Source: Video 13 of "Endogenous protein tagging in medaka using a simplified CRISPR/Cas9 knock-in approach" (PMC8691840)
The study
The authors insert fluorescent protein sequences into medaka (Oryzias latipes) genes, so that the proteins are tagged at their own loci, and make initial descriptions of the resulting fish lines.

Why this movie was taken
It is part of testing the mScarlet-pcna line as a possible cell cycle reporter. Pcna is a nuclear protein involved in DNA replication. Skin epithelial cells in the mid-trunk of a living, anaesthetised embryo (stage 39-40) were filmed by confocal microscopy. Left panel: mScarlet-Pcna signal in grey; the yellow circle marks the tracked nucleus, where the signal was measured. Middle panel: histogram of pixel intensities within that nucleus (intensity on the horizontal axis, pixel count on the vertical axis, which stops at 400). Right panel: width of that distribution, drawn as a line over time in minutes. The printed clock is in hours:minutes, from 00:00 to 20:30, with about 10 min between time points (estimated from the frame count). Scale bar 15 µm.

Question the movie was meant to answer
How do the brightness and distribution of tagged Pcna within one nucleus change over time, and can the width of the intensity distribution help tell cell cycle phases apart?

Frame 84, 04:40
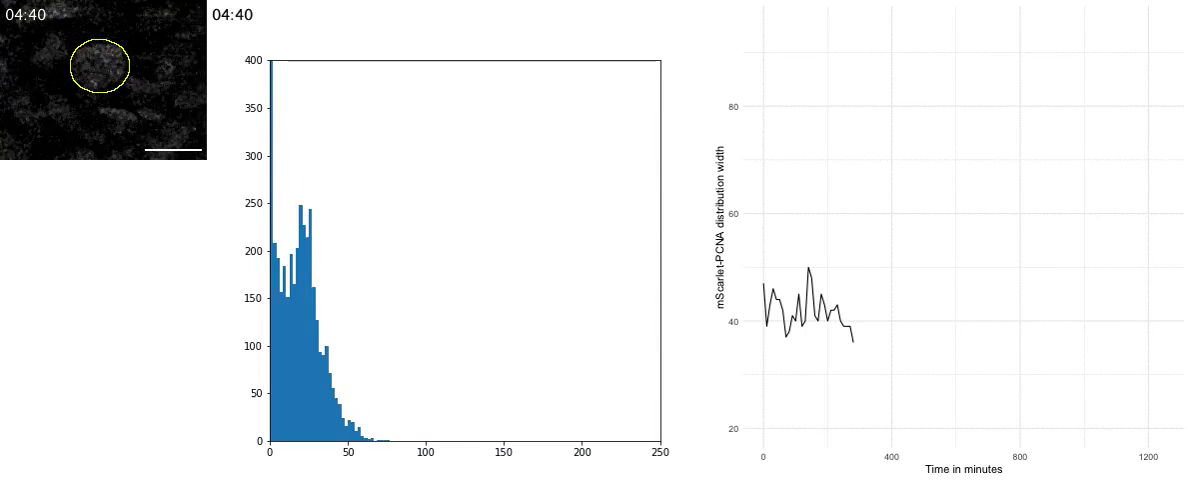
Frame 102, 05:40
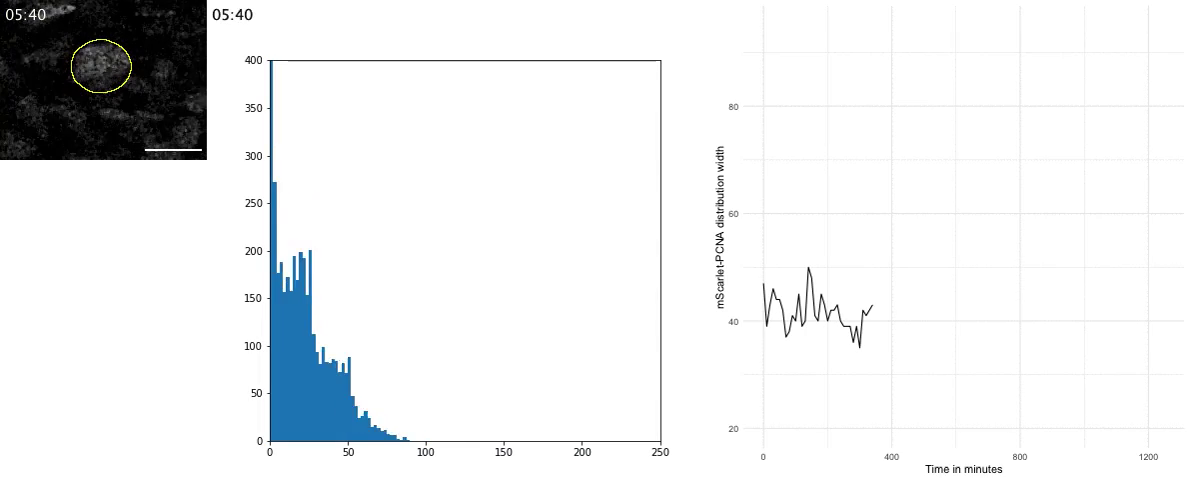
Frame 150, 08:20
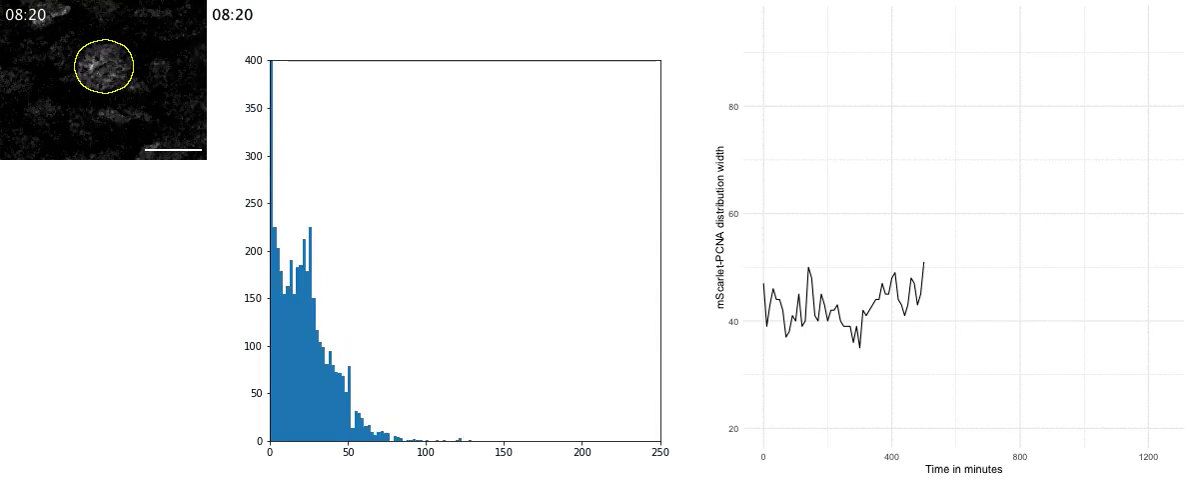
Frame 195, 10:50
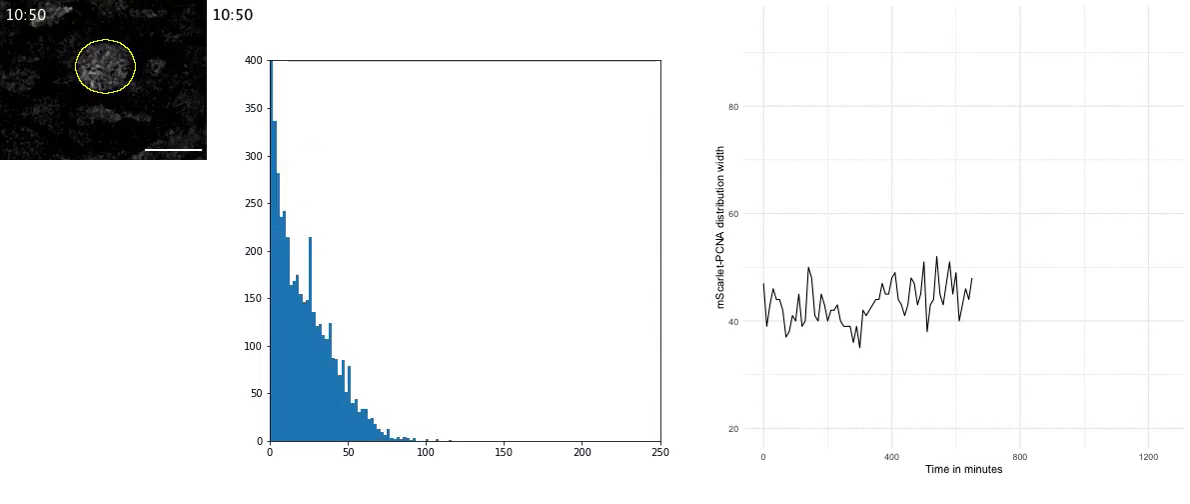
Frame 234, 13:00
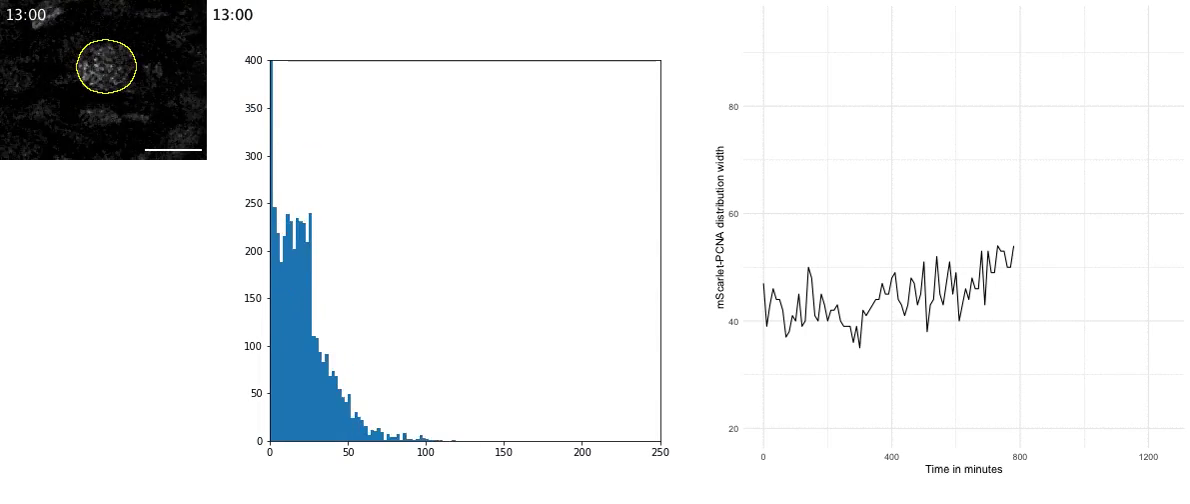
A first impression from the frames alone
Nuclear Pcna rises hours before coarse replication foci appear, while neighbours fade. Seen: the mean nuclear signal rises by about half between 05:00 and 06:40 and stays raised on average. The histogram shifts upward as a whole and no lasting foci form. Distinct foci stand out only at about 14:00, roughly seven to nine hours later. Neighbours do not brighten and keep fading, so a change in illumination does not explain the rise. Established: in human cells tagged at the endogenous locus, the Pcna climb is used to mark S-phase entry. Inference: the rise may be the real G1/S mark, which the width measure misses. It could also be late G1 loading of the pool, or this one nucleus moving in depth. If it marks S entry, mean intensity normalised to neighbours would time S onset better than width.

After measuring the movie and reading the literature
Sudden early Pcna rise may be focus drift
In one filmed nucleus a DNA-copying protein seems to jump by half hours before bright copying spots appear, but the jump comes as a bright band sweeping across the nucleus, probably because it shifts through the focal plane, and the smaller lasting rise is already in the paper.

What cannot be tested comes first. Whether the early rise is real needs whole-nucleus depth stacks and an S-phase marker, and these files have neither. Everything below concerns one nucleus; Videos 12 and 14 show the same one.

The first reader's number holds: the mean climbs from 36 to 57 between 05:00 and 06:40. But 05:00 is the bottom of an oscillation. Against the average of the first five hours the lasting gain is 13%, and autocorrelated noise gives such a change point one time in ten.

The nucleus does not brighten as a whole. From 04:30 to 05:30 its lower half dims by a third while its upper half brightens by nearly half. About four bright bands sweep down it in seven hours, each slower, and the rise is the last sweep. Afterwards the halves move together. Peak brightness at each position is the same before and after (80th percentile 57.6 and 57.7), though typical brightness rises. Sideways drift slows over the same hours. The likeliest cause, about 65%, is that the nucleus shifts or tilts through the focal section and then settles.

Several results speak against a pure focus effect. None of six neighbours shows opposed halves, and no shared band phase was found in the field. Video 11 has no bands. The centre of the nucleus rises lastingly by about 20%, and peak brightness is temporarily up about 10% at 5.4-8.1 h. The equal peak levels are also weakened by greater early variation. A local tilt could explain the silent neighbours, but this is untested. So the step's cause is open, and S entry at this time is not excluded.

A modest real rise probably lies underneath. The paper states that nine of nine dividing cells rise before speckles, and plots this trace in Fig 4C and Video 14. One of nine non-dividing traces in Fig 4-S1D oscillates similarly, so such a jump need not mean replication.

Lasting foci also start earlier than 14:00: stable grain shows in hourly averages from about 9-10 h and strengthens to 15 h. Fine-to-coarse foci are known from zebrafish.

Timing S entry by a Pcna climb is established in human cells (PMC5464964), while in HeLa the mean rises before foci (PMC11311332). What remains new is a caution from one nucleus: a single-circle mean can carry band sweeps large enough to mimic a step.

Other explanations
(a) S entry at 05:00-06:40. For: rising mRuby-PCNA marks S onset in RPE-1, 45 min before cyclin A2 (PMC5464964); lasting core rise and temporary 10% peak excess; fine lasting texture some hours later. Against: opposed halves, unchanged lasting peak level, change point p = 0.105. The authors' S label from 00:00 has no independent marker. About 10-15%.
(b) Late-G1 build-up. For: HeLa PCNA rises through G1 until about 2 h after first foci (PMC11311332). Against: same focus problem; early foci may be unresolved. About 10%.
(c) Continued S-phase accumulation (authors). Fits the slow part; most of nine plotted traces rise, some only slightly or after a fall. Likely for the slow part, not for the sharp step.
(d) Real movement of Pcna or cell deformation making the bands: not excluded; 0 of 6 neighbours banding fits something local to this nucleus. A local tilt would fit too.
(e) Illumination change: unlikely, halves of one nucleus move oppositely.
(f) Splice or moved circle: not found; Videos 12 and 13 agree, circle area stable.
(g) Neighbour fading is bleaching or G1 decline: not separable here.

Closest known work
Nearest: PMC8691840 (source, opened), same cell and same rise before speckles, plotted and read as S phase. PMC5464964 (Zerjatke 2017, opened): PCNA increase defines S onset, checked with cyclin A2 and geminin; width marks S/G2; cultured cells; warns about complex 3D structures. The idea proposed here is already theirs. PMC11311332 (opened): HeLa PCNA mean rises before foci; texture marks S start. PMC4440926 (opened): zebrafish PCNA chromobody, fine speckles become fewer and larger. PMC12222638 (opened): no pcna match. PMC3447815: search abstract only. Left as new: only the caution that this nucleus's plotted trace carries sweeping bands, an observation from one nucleus.

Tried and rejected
Shared band phase in the field: negative (R2 0.12, null 0.14); the phase estimate slips at 1.7-2.3 h. Opposed halves in neighbours: 0 of 6. Bands in Video 11: none. Top-left neighbour: its 60% step is discarded because the tracked spot runs into the printed clock; away from the text there is no lasting step, and it follows the upper half of the nucleus, r = 0.67, no null tested. The brighter-half measure is biased upward when the halves differ; the per-position percentiles were added for this, but they too are lifted by the larger early variation (SD 12.1 against 7.1), so equal percentiles do not prove equal levels. Texture correlation cannot date S entry: background patches give 0.2-0.4. First ring-finding script failed and was replaced.

